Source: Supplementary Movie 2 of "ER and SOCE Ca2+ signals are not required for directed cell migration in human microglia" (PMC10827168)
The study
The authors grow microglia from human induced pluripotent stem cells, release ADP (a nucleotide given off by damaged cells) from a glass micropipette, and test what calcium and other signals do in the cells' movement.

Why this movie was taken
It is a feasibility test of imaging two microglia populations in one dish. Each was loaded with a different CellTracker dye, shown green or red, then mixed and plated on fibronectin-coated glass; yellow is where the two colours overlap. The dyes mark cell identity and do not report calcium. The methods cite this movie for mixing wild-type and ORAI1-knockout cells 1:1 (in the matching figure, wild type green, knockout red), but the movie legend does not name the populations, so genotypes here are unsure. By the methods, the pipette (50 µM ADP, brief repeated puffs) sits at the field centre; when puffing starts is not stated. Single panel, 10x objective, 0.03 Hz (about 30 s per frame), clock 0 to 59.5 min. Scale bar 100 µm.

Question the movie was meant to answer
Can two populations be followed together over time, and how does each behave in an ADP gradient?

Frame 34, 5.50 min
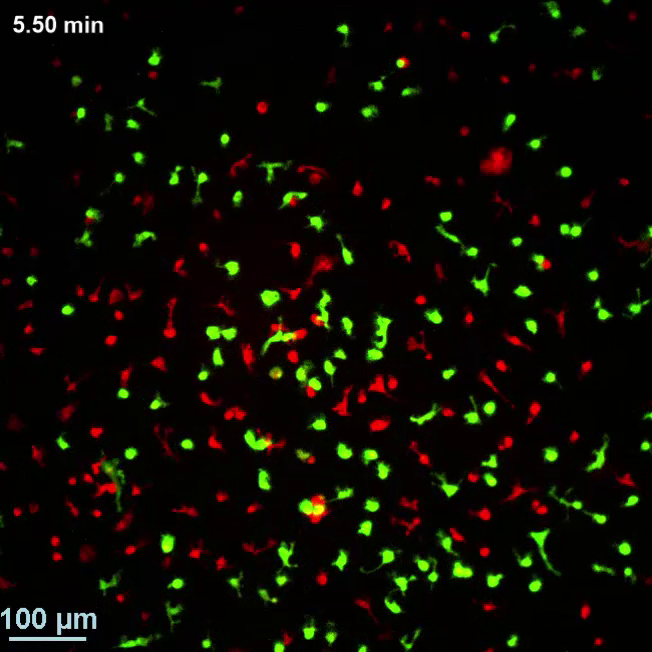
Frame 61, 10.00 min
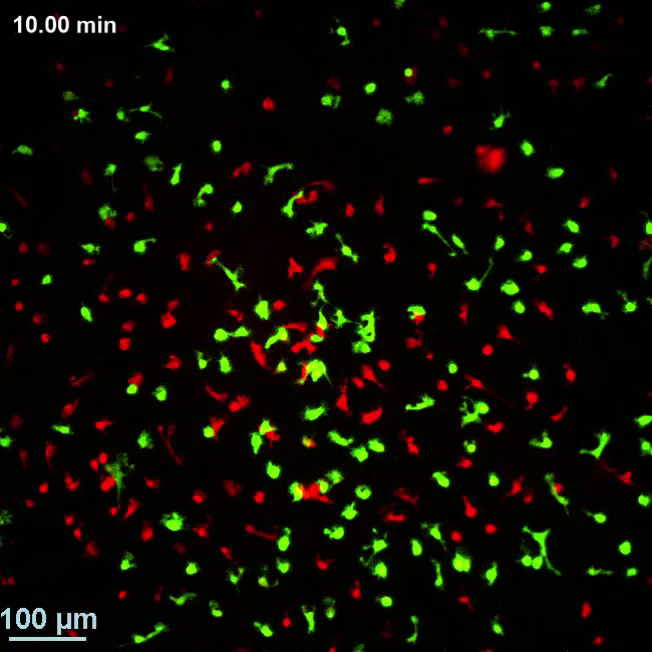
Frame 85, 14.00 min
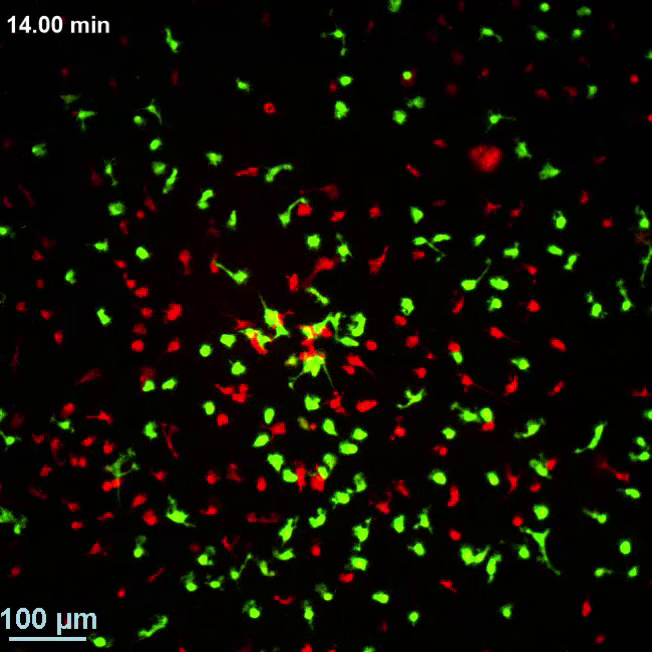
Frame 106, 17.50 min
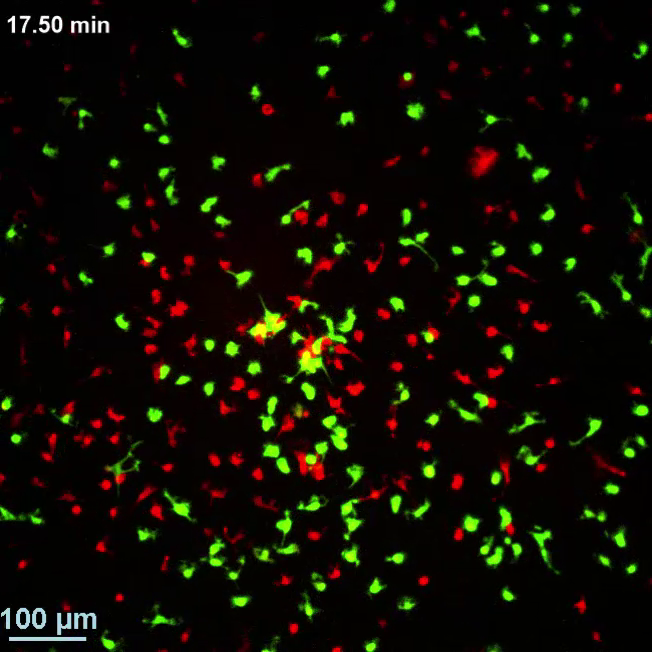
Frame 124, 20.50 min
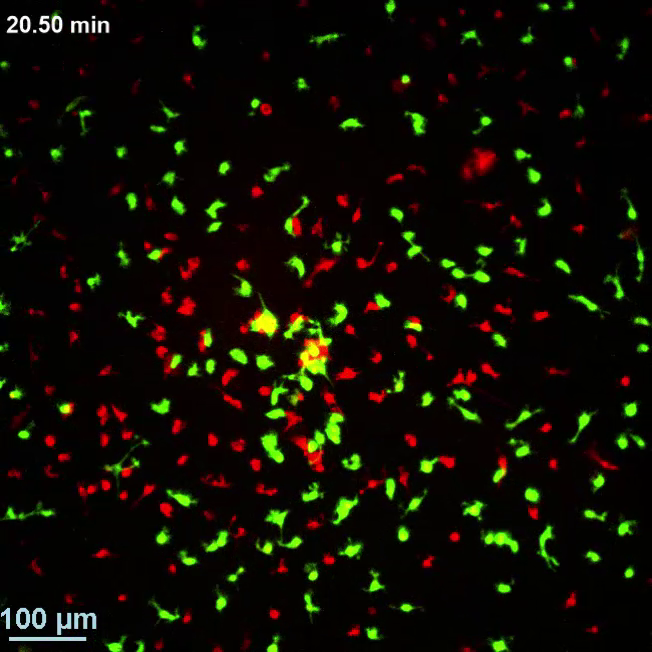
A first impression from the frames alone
Both populations migrate inward equally, with no visible ORAI1-type deficit. Matched for distance, side and time, inward speeds in the notes differ by only about 0.1 µm/min out of about 3.4, and both identities enter the aggregate. If these are wild-type and ORAI1-knockout cells, as the matching figure suggests, loss of sustained calcium entry does not greatly reduce net approach here. That would be unexpected given earlier reports of poor migration to ATP in mouse microglia lacking ORAI1 or STIM1. Equal mean speed could still hide differences in persistence, turning or stopping, and cell contact in a mixed dish could let one population carry the other.

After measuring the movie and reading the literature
Both dyed microglia populations approach ADP equally well
In one dish, green- and red-dyed human microglia crawl toward the ADP pipette at the same average speed and directness within error, which the source paper already reports as its result for normal versus ORAI1-lacking cells.

Two populations of human microglia, one green and one red, were mixed in a dish with ADP released near the middle. The first reader said both approach equally and that, if the red cells lack ORAI1, losing sustained calcium entry does little harm. The observation holds in this dish, the reading is supported, and both are already in the source paper. What cannot be tested here comes first: the genotypes, a dye swap, unmixed dishes and replicates.

I removed repeated frames, leaving 120 images, tracked each colour, and measured five-minute steps between 80 and 400 µm from the aggregate. On average 343 of 371 green and 376 of 400 red tracks moved inward. Mean inward speeds were 3.24 and 3.34 µm/min. Matched for distance, time and angle, red was faster by 0.09, with a 95% interval of -0.20 to +0.46; resampling whole sectors gave -0.22 to +0.40. Path speed, efficiency and straightness agreed. Slowing red artificially by 15% was detected, so a moderate deficit would have shown; one of about 6% would not.

Some measurements speak against exact equality. Red was faster in the upper quadrant and beyond 400 µm, green in 4 of 12 sectors, and turning was borderline higher in red. With one dish and many comparisons I give these little weight, and none shows a red deficit in approach overall.

Could wild-type cells carry the others? Red cells with no green cell within 35 µm showed no deficit, though earlier contact and diffusible signals remain open. Drift is unlikely: cells converge from all sides and slow cells shift in mixed directions.

Genotype is inferred, not seen. The legend does not say, but the Methods paragraph on wild-type green and ORAI1-knockout orange cells cites this movie. Calcium was not imaged here, so the mechanism rests on the paper. It shows that knockout cells lose store-operated entry, yet in six experiments do not differ significantly in directed migration or other motility measures, with similar results without external calcium. The journal version repeats this. STIM1-null mouse microglia migrated to ATP at one third of normal, but gene, species, agonist and assay differ, so the two need not conflict (inference).

What is added is an hour-long look at one dish, with turning, pausing and isolation checked. It agrees with the published conclusion and is not new.

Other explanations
1. Both populations are wild type, a feasibility test only (about 12%). For: the legend says 'two iMG populations'. Against: Methods cite the movie in the WT/KO paragraph. It would not change the paper's own n = 6 result.
2. Contact or shared signals: wild-type cells carry or guide knockout cells (about 2%). For: mixed dish; diffusible relay is untested. Against contact: with no other-colour detection within 35 µm (544 green, 580 red windows), red shows no deficit (+0.21, CI -0.16 to 0.64); with no neighbour within 30 µm, +0.04 (-0.41 to 0.46). Neighbours are judged at the window midpoint only, so past contact is not excluded.
3. Stage drift or bulk flow, or a dye or detection effect masking a true deficit (about 1%). Against drift: tracks converge from all sides, inward means are positive in all four quadrants (2.2-4.2 µm/min), and the ten listed slowest long tracks shift in mixed directions, nine by about 10 px or less and one by 16 px over up to an hour. A dye effect exactly cancelling a deficit cannot be tested without a swap.
Separate question, not a cause: equal means could hide different turning or stopping. Turning is borderline overall (+1.1 degrees) and +0.3 at 100-300 µm; pausing does not differ clearly.

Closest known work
Nearest: PMC10827168 (source, opened): same comparison and conclusion with more replicates.
PMC12424127 (Cell Calcium version, opened by keyword): same statement in print, Fig. 5I-J and Suppl. Fig. 6A-F; it discusses species and assay differences from rodent work.
PMC5331284 (opened by keyword): STIM1-null mouse microglia; migration to 50 µM ATP in a chamber assay fell to one third of WT. Differs in species, gene, agonist and assay, with the opposite outcome.
PMC8616168 (search opening only): ORAI1-knockout HEK-293 cells with greatly reduced SOCE; migration result not read.
PMC8906810 (search opening only): TREM2-knockout iPSC-microglia and ADP calcium signals; different gene.
Left as new: only an hour-long look at one dish, with turning, pausing and isolation checked. No new biological conclusion.

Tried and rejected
Hidden difference in turning, pausing or straightness: none clear. Dependence on contact with the other colour: no red deficit when isolated. Tracks of 20 min or more, or first 10 min only: no red deficit. Drift: no common shift in slow tracks. Overconfident intervals from track fragments: sector resampling gives similar intervals. Far-field red advantage: kept only as a weak lead. The red blob as a fixed mark: rejected, it changes shape. media-1 as a replicate: no second identity.

